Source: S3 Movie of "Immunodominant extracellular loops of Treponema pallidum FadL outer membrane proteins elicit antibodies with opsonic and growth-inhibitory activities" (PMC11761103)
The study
The authors raise rabbit and mouse antisera against surface-exposed loops of outer membrane proteins of the syphilis spirochete, Treponema pallidum subsp. pallidum, and test what these sera and sera from infected animals do to live spirochetes grown in culture.

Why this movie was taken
It is one of a set of movies comparing different sera. Nichols strain spirochetes were cultured for seven days with cottontail rabbit epithelial cells (Sf1Ep) in TpCM-2 medium under low oxygen, here with 10% heat-inactivated rabbit antiserum against Tpp17, a treponemal lipoprotein used as a periplasmic control antigen. Heat inactivation removes complement activity. The harvested sample was filmed by dark-field microscopy: there is no fluorescent marker, and objects that scatter light look bright on a dark background. Single panel. Whether the supernatant or the trypsin-released fraction is shown, the frame interval and the scale are not stated.

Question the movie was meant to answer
After seven days with this antiserum, what do the spirochetes look like, do they move and how, and what else is present in the field?

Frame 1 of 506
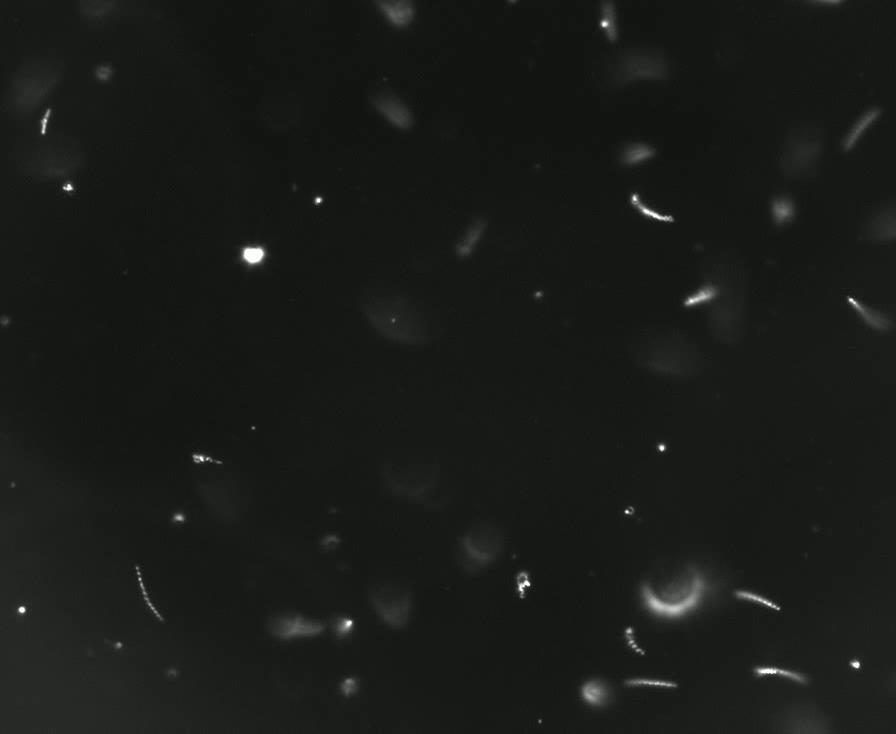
Treponema pallidum is a thin spirochete that swims with flagella housed inside it, in the periplasm between the inner and outer membranes. Known from other work, flagellar motors near both poles turn these filaments against the cell cylinder, so the wave-shaped body rotates, bends and flexes. Its outer membrane is fragile and carries few exposed proteins, while most of its abundant lipoproteins, Tpp17 here, face the periplasm. Antibodies to Tpp17 should therefore find little to bind on an intact cell, and without active complement they should not lyse it. The movie tests whether seven days in this serum leaves the spirochetes well formed and motile.

At the start, many spirochetes are present, mostly lying singly rather than in large clumps. Several slender cells scatter light as an evenly spaced row of beads, the turns of an intact body wave, and some are gently curved. Others are contorted: one is folded into a small loop, and the one in the close-up has a thickened, tangled end and a thin tail. That could be flexing, a damaged cell or two cells entangled. Blurred shapes are probably spirochetes or debris at other depths. The compact bright bodies are probably debris, perhaps from Sf1Ep cells. Motility cannot be judged from one frame.

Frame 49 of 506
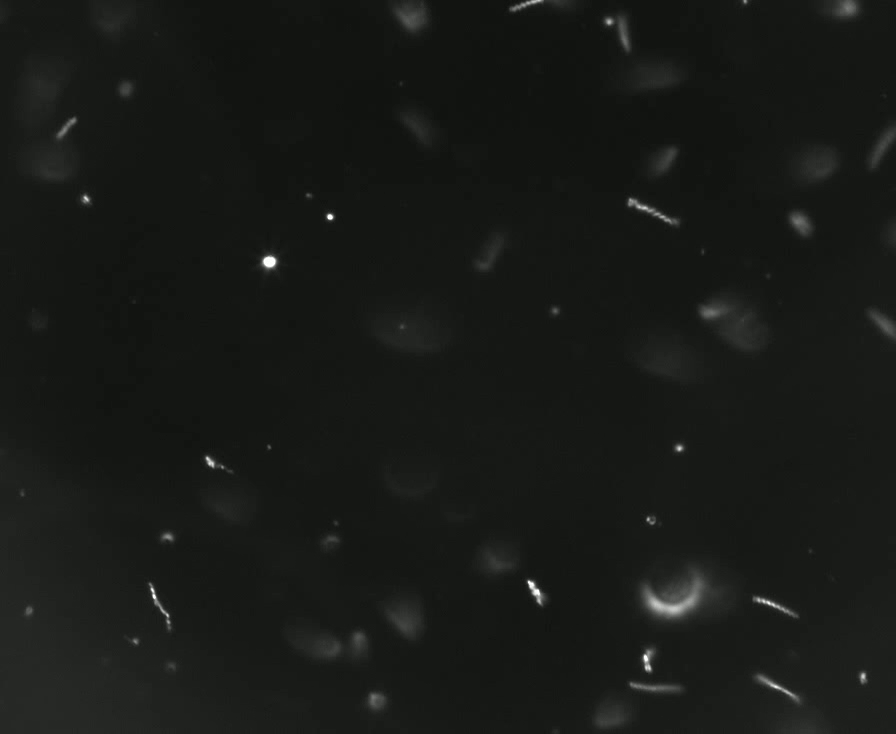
The spirochetes are motile, and they spend that motion on bending in place rather than on travel. One cell in the lower right group goes from a shallow curve to a sharp mid-body kink, straightens, kinks and folds again, then ends nearly straight. Another, in the upper right, loses its hooked end and extends into a line of clear turns. The looped cell opens into a forked shape, closes, and ends compact and elongated, so its loop was at least partly flexing rather than a fixed deformity.

Such large, reversible bends exceed the passive jiggle of nearby particles. They probably come from periplasmic flagella working against the cell cylinder, which would require energised motors and a sound envelope. No clear directed swimming appears: many cells and particles share a slow drift, which may also have carried in the spirochete at the field edge. The tangled cell mostly drifts and keeps its thickened end, so damage or entanglement remains possible there.

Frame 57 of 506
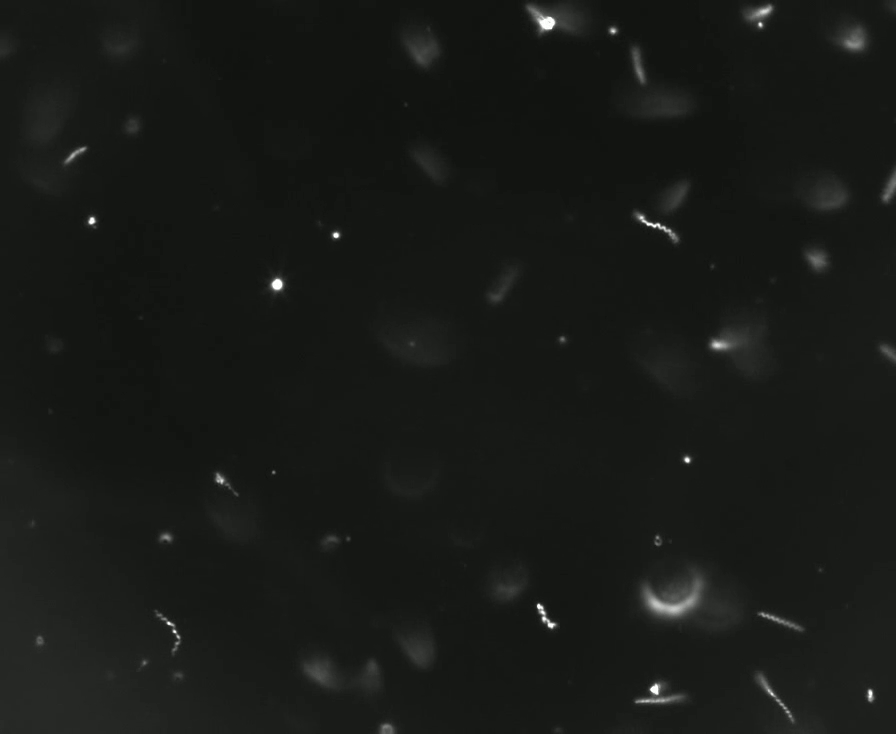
The spirochetes keep flexing, and the cell in the close-up shows that its bend reverses. Its body arches one way, flattens, curves the opposite way, then straightens into a shallow S, while its fine helical turns stay visible. The cylinder therefore seems to keep its wave while a larger bend passes over it. Flagellar torque could be bending it first to one side and then the other, or a curved cell could be rolling about its long axis; this view cannot separate the two. Either would probably need working periplasmic motors.

In the lower right group, the kinking cell bends and straightens twice more, and its straighter neighbour arches at mid-body and flattens, so it is active too. The lower left cell grows more curved, with distinct turns.

A surge of flow now sweeps most cells and particles one way, several times faster than before. They travel different distances, and the blurred crescent does not move, which fits fluid flow rather than a moving stage. The kinking cell keeps its upper end in place, so that end may be held. The surge carries a short beaded spirochete up to the neighbour, where it shortens into a bright lump, probably folding or tipping end-on; attachment is not established. No cell outruns the flow.

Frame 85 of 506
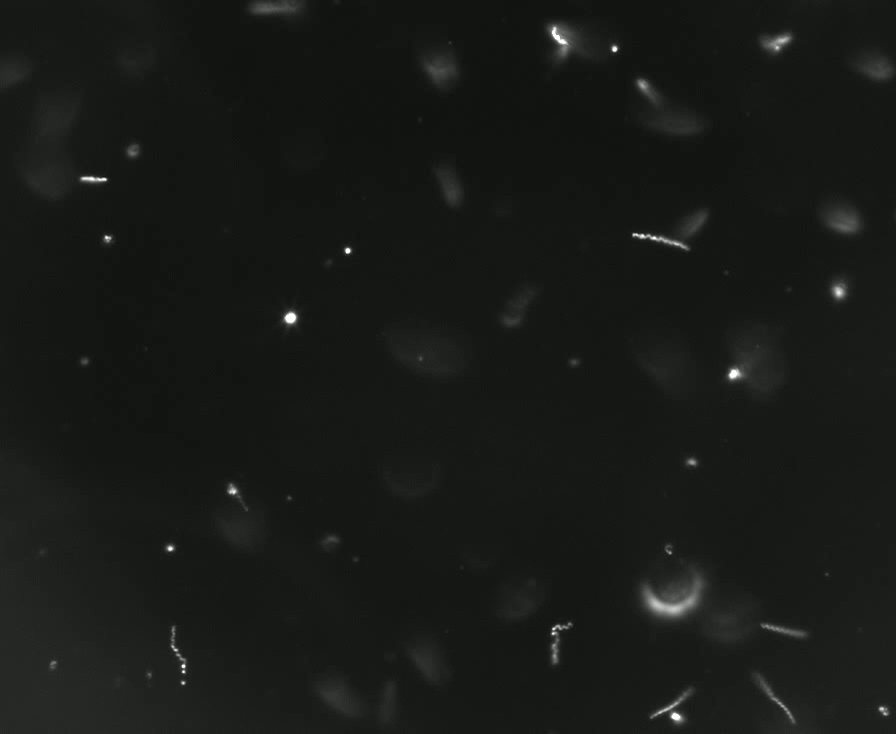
The spirochetes go on flexing, and in the close-up cell most of the bending is now at one end. That end hooks one way, then the other, before the whole body straightens with its fine turns evenly visible. The rest of the body changes less, which suggests torque acting mainly near that pole, where motors are known to sit, although rolling of a hooked cell would look similar.

The folded cell forks, then opens to a right angle with two beaded arms, so it is mobile; a second, entangled cell remains possible. The lower left cell curls and unfolds, while the kinking cell bends and straightens again.

Not all spirochetes share the drift, which slows again after its surge. The kinking cell keeps its upper end in place while its lower part swings, so that end is probably tethered to the glass. The short beaded spirochete, still condensed into a bright lump, crosses from one side of its neighbour to the other, arguing against firm attachment between them. No cell shows clear directed swimming.

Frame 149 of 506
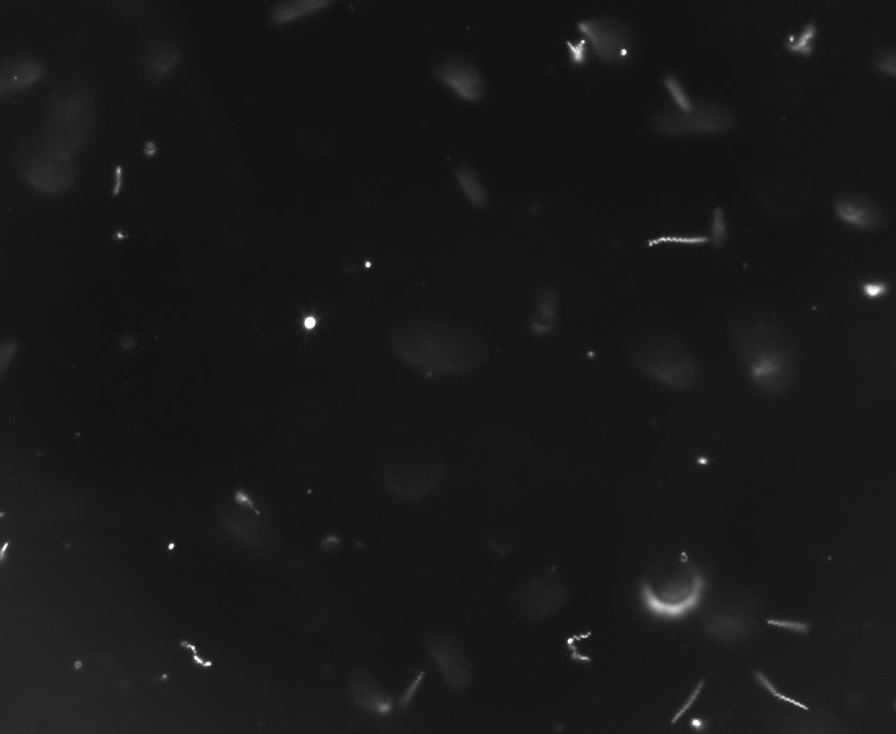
The spirochetes still flex without making headway, and the close-up cell shows that its bending is not confined to one end. It bends sharply at mid-body, holds that bend for many frames, flattens, bends again and straightens with sharply resolved turns; then one end hooks one way and flips to the other. Bends at several places, with the body wave kept, fit motor torque passing along the cylinder, though rolling could contribute. The cell shifts about as far as nearby particles, so this movement is not propulsion.

The contorted body at the upper edge loops, opens into a beaded strand and refolds, so it is a flexible spirochete rather than debris. The folded cell likewise compacts, lengthens and opens into a C, while the kinking cell bends at mid-body again. The bright lump beside its neighbour puts out a thin tail, as a partly folded spirochete would.

The shared drift now reverses along one axis. A short spirochete in the upper left, which had been turning one way, turns back smoothly through about a right angle with little bending. Because its turning reverses at about the same time as the flow, it is probably tumbling passively, and some cells may be inactive.

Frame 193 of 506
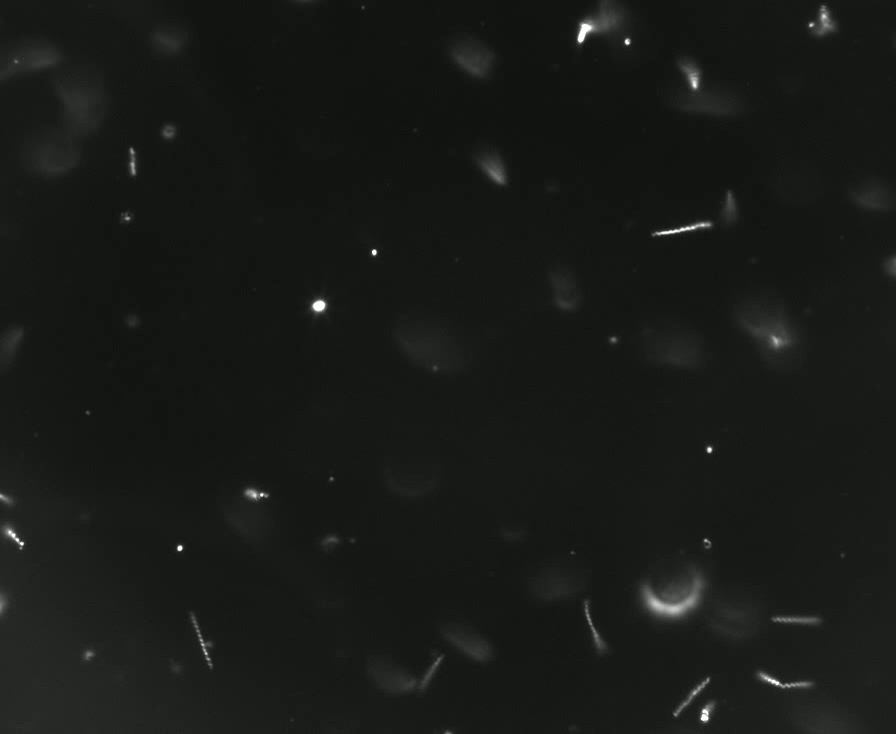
The two most contorted spirochetes unfold, showing that their shapes were reversible flexing rather than fixed damage. The lower left cell goes from a knotted curl through a hook to a nearly straight rod with evenly spaced turns. The folded cell opens from a C into one gently curved strand, about as long as the close-up cell. This makes the second, entangled cell suggested earlier unlikely. Recovering the regular wave after such tight folding suggests an elastic, largely intact cell cylinder, with periplasmic flagella probably driving the bends.

The close-up cell kinks near one end, arches sharply at mid-body, then straightens again, still moving no farther than nearby particles. The kinking cell in the lower right bends anew. Its two neighbours bend only slightly, but those shallow curves keep changing, so they are probably weakly active rather than inert. No cell shows directed swimming, so activity in this serum remains uneven but clearly persists. The tangled cell draws in its thin tail, which could be flexing or tilting out of focus.

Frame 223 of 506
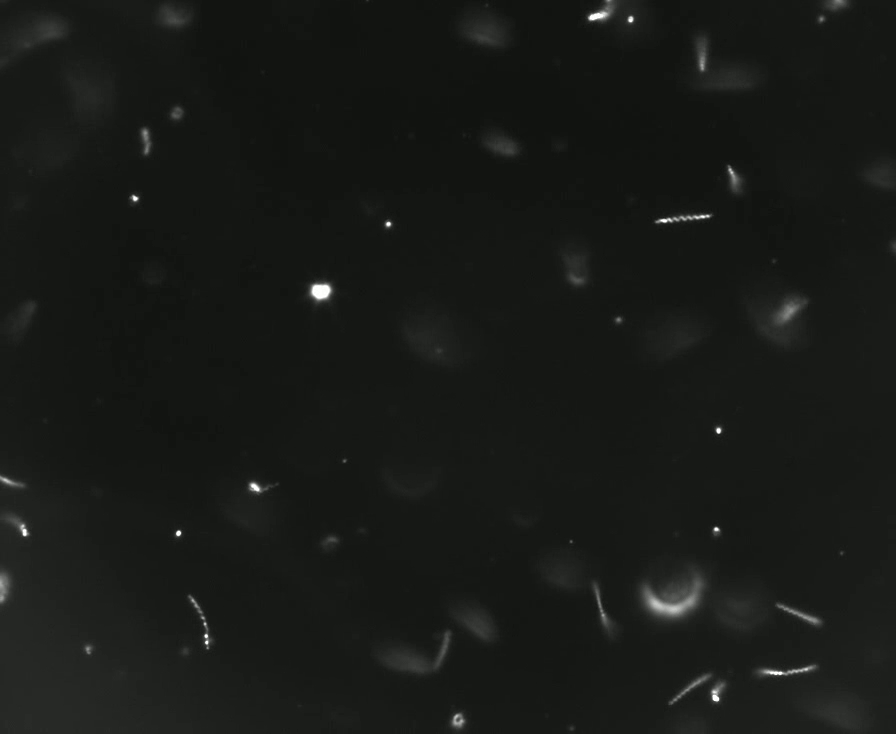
The spirochetes keep flexing in place, and two that had bent only slightly now change posture more. In the lower right group, one straight neighbour of the kinking cell bends and then eases to a shallow curve. The other tilts gradually with shallow bends, while its lower end hardly moves as particles drift past, so it is probably pivoting on an end held at the glass. The kinking cell itself opens from a V into a shallow curve.

The lower left cell kinks near one end, straightens, then curves along its length with its turns still distinct. A spirochete at the left edge swings and hooks into an arch. Such changing bends again suggest energised periplasmic flagella, with no clear net swimming.

The tangled cell's tail thins and extends again, so its withdrawal was reversible, but its thickened end persists and may be a fold, damage or entanglement. One small ring becomes a bright point, which fits a particle changing focus rather than a spirochete rounding up.

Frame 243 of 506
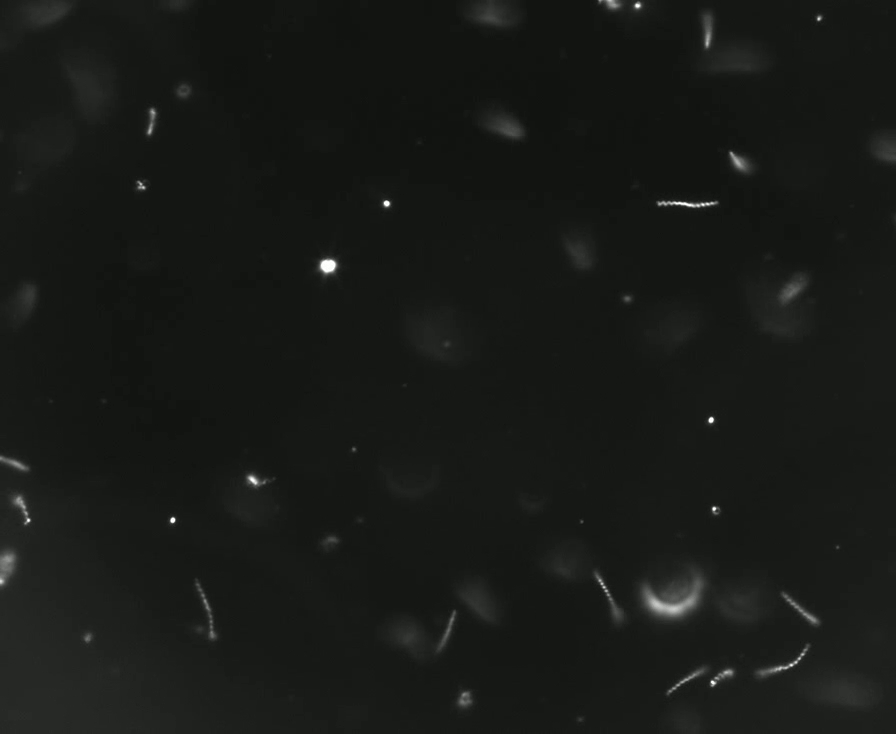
The spirochetes keep flexing while fluid carries most of them slowly along, and the upper right cell settles into a fast, regular rocking. Its shallow bend reverses again and again, an arch returning every three or four frames, with a straight or oppositely dipped body between and the turns still regular. Such steady reversal suggests working periplasmic motors, though it could be a gently curved cell rolling at a constant rate. The lower left cell hooks at its lower end and then straightens. The kinking cell in the lower right flattens, then swings one end upward. None clearly outruns the nearby particles.

Beside the kinking cell, the short spirochete that had condensed into a lump extends again into a short, curved row of turns, so its compact form was a reversible fold or a steep tilt.

The slowly tilting neighbour turns further while its lower end stays nearly still, favouring a pivot on an attached end over free tumbling; the drift could supply the push. The tangled cell keeps its thick end and thin tail, so it remains unresolved.

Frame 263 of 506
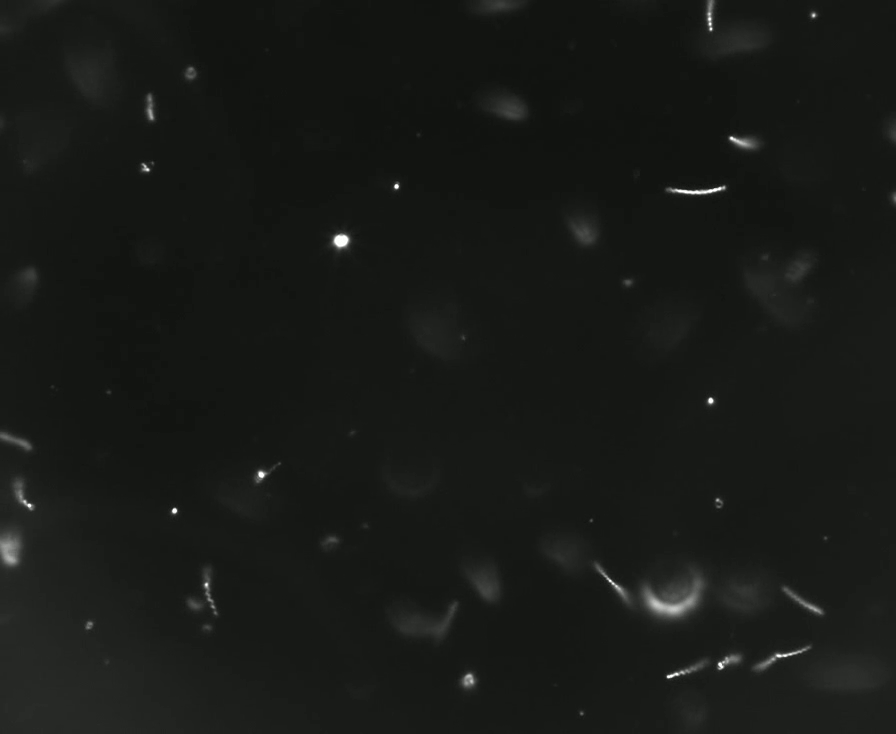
The spirochetes continue to bend and recover without swimming anywhere, and the upper right cell keeps up its regular rocking. An arch returns about every four frames, each followed by a dip of similar depth, and the body passes through a straight, even wave between them. So steady a beat favours a gently curved cell rolling about its long axis, or bends driven at a constant rate; either would probably need working periplasmic motors. The kinking cell in the lower right flattens and kinks again at mid-body, less regularly.

The tangled cell changes most in shape: its thick end condenses to a bright point while its thin tail straightens and swings round. At least part of that thickness was therefore changeable, perhaps a coil tightening or turning end-on to the view. A lasting knot, local damage or an attached particle remains possible.

The left-edge cell curves into a hook as one end blurs, and the lower left cell looks shorter as its upper end blurs, so both are probably tilting through the focal plane rather than shrinking. Particles drift farther in some places than in others, which fits uneven flow and explains most displacement.

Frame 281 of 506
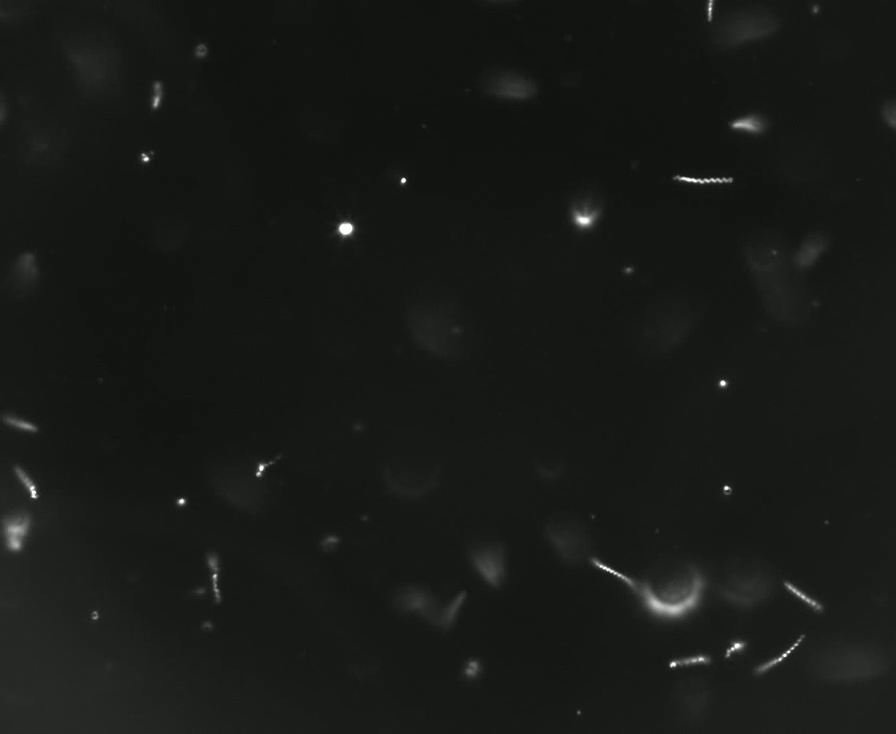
The spirochetes keep reversing their bends, and the upper right cell does so in a steady beat. Its arch returns about every four or five frames, four times in this interval, with dips between; then the beat weakens and the body straightens with its helical turns sharply resolved. The intact wave after each bend again favours energised periplasmic motors, although a curved cell rolling over could give the same beat.

The left-edge cell opens its hook into a nearly straight rod, and the kinking cell in the lower right loses its sharp mid-body bend, passing through a straight posture to a shallow curve.

In the tangled cell, the single bright point separates into a few close spots while the thin tail stays attached. This fits a coil loosening or turning to the view better than one attached particle, but damage remains possible.

The spirochete beside the blurred crescent swings as it drifts: its middle travels about as far as nearby particles, so the lag of its upper end needs only rotation, not a tether. Its other end meets the crescent only in projection; contact is unproven. No cell shows directed swimming.

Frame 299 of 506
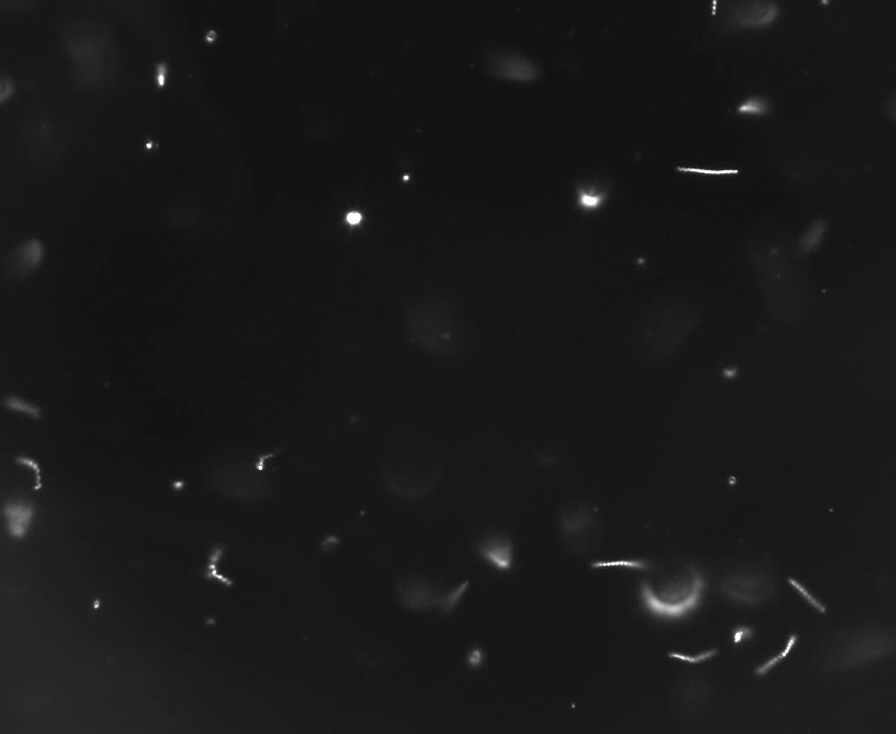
The spirochetes keep flexing in place, and the cell beside the blurred crescent rotates while the fluid carries it. It swings from oblique to nearly horizontal; its outer end hardly shifts, but its middle travels as far as the drifting particles, so rotation plus drift explains the motion without a tether. Its inner end slides along the crescent's rim, which argues against firm contact there.

Folding resumes elsewhere. The lower left cell goes from nearly straight to an L as its lower end swings out, and the left-edge rod bends back into a hook. Two of the lower right group bend at mid-body, while the third stays straight. Such unsynchronised bends are poorly explained by shared drift and favour each cell's own periplasmic motors.

The upper right cell again reverses its bends, now more slowly and shallowly, about every five or six frames, and briefly kinks one end. Its turns fade and sharpen along the way, which could reflect rolling of a flattened wave, known from other work, or just focus and motion blur. It moves only as far as nearby particles, so it is not swimming.

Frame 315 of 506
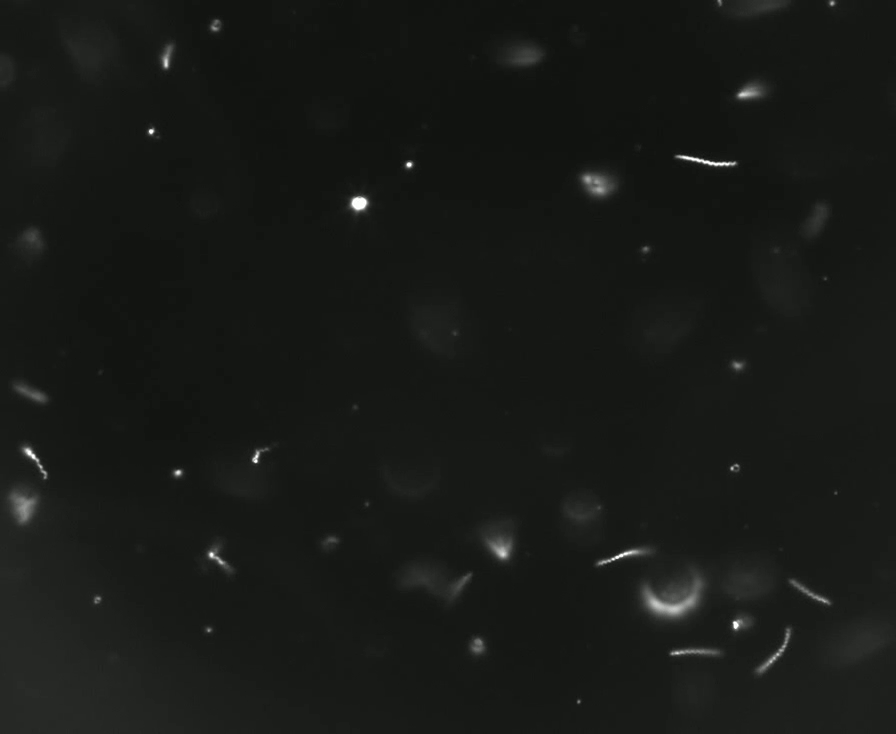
The spirochetes keep flexing in place, and the slowly tilting cell in the lower right group adds a shallow curve to its turning, so it is weakly active rather than simply pushed round. Of its neighbours, one flattens its mid-body kink and stays nearly straight, while the other straightens and curves repeatedly. Such differing rhythms still favour each cell's own periplasmic motors.

The cell near the blurred crescent goes on rotating as it drifts: its inner end rises clear of the rim and its outer end lags, while its middle moves roughly with the particles. The left-edge hook opens into a strand of distinct turns. The lower left cell's upper arm shortens and blurs, probably tilting or folding.

In the close-up, a compact body changes from a bright crescent to a mottled cluster while drifting with nearby particles. Before it came into focus it was a blurred, rod-like shape about as long as a spirochete, so it may be a tightly coiled or end-on cell as well as irregular debris; no regular turns settle the matter. Nothing shows a spirochete lysing.

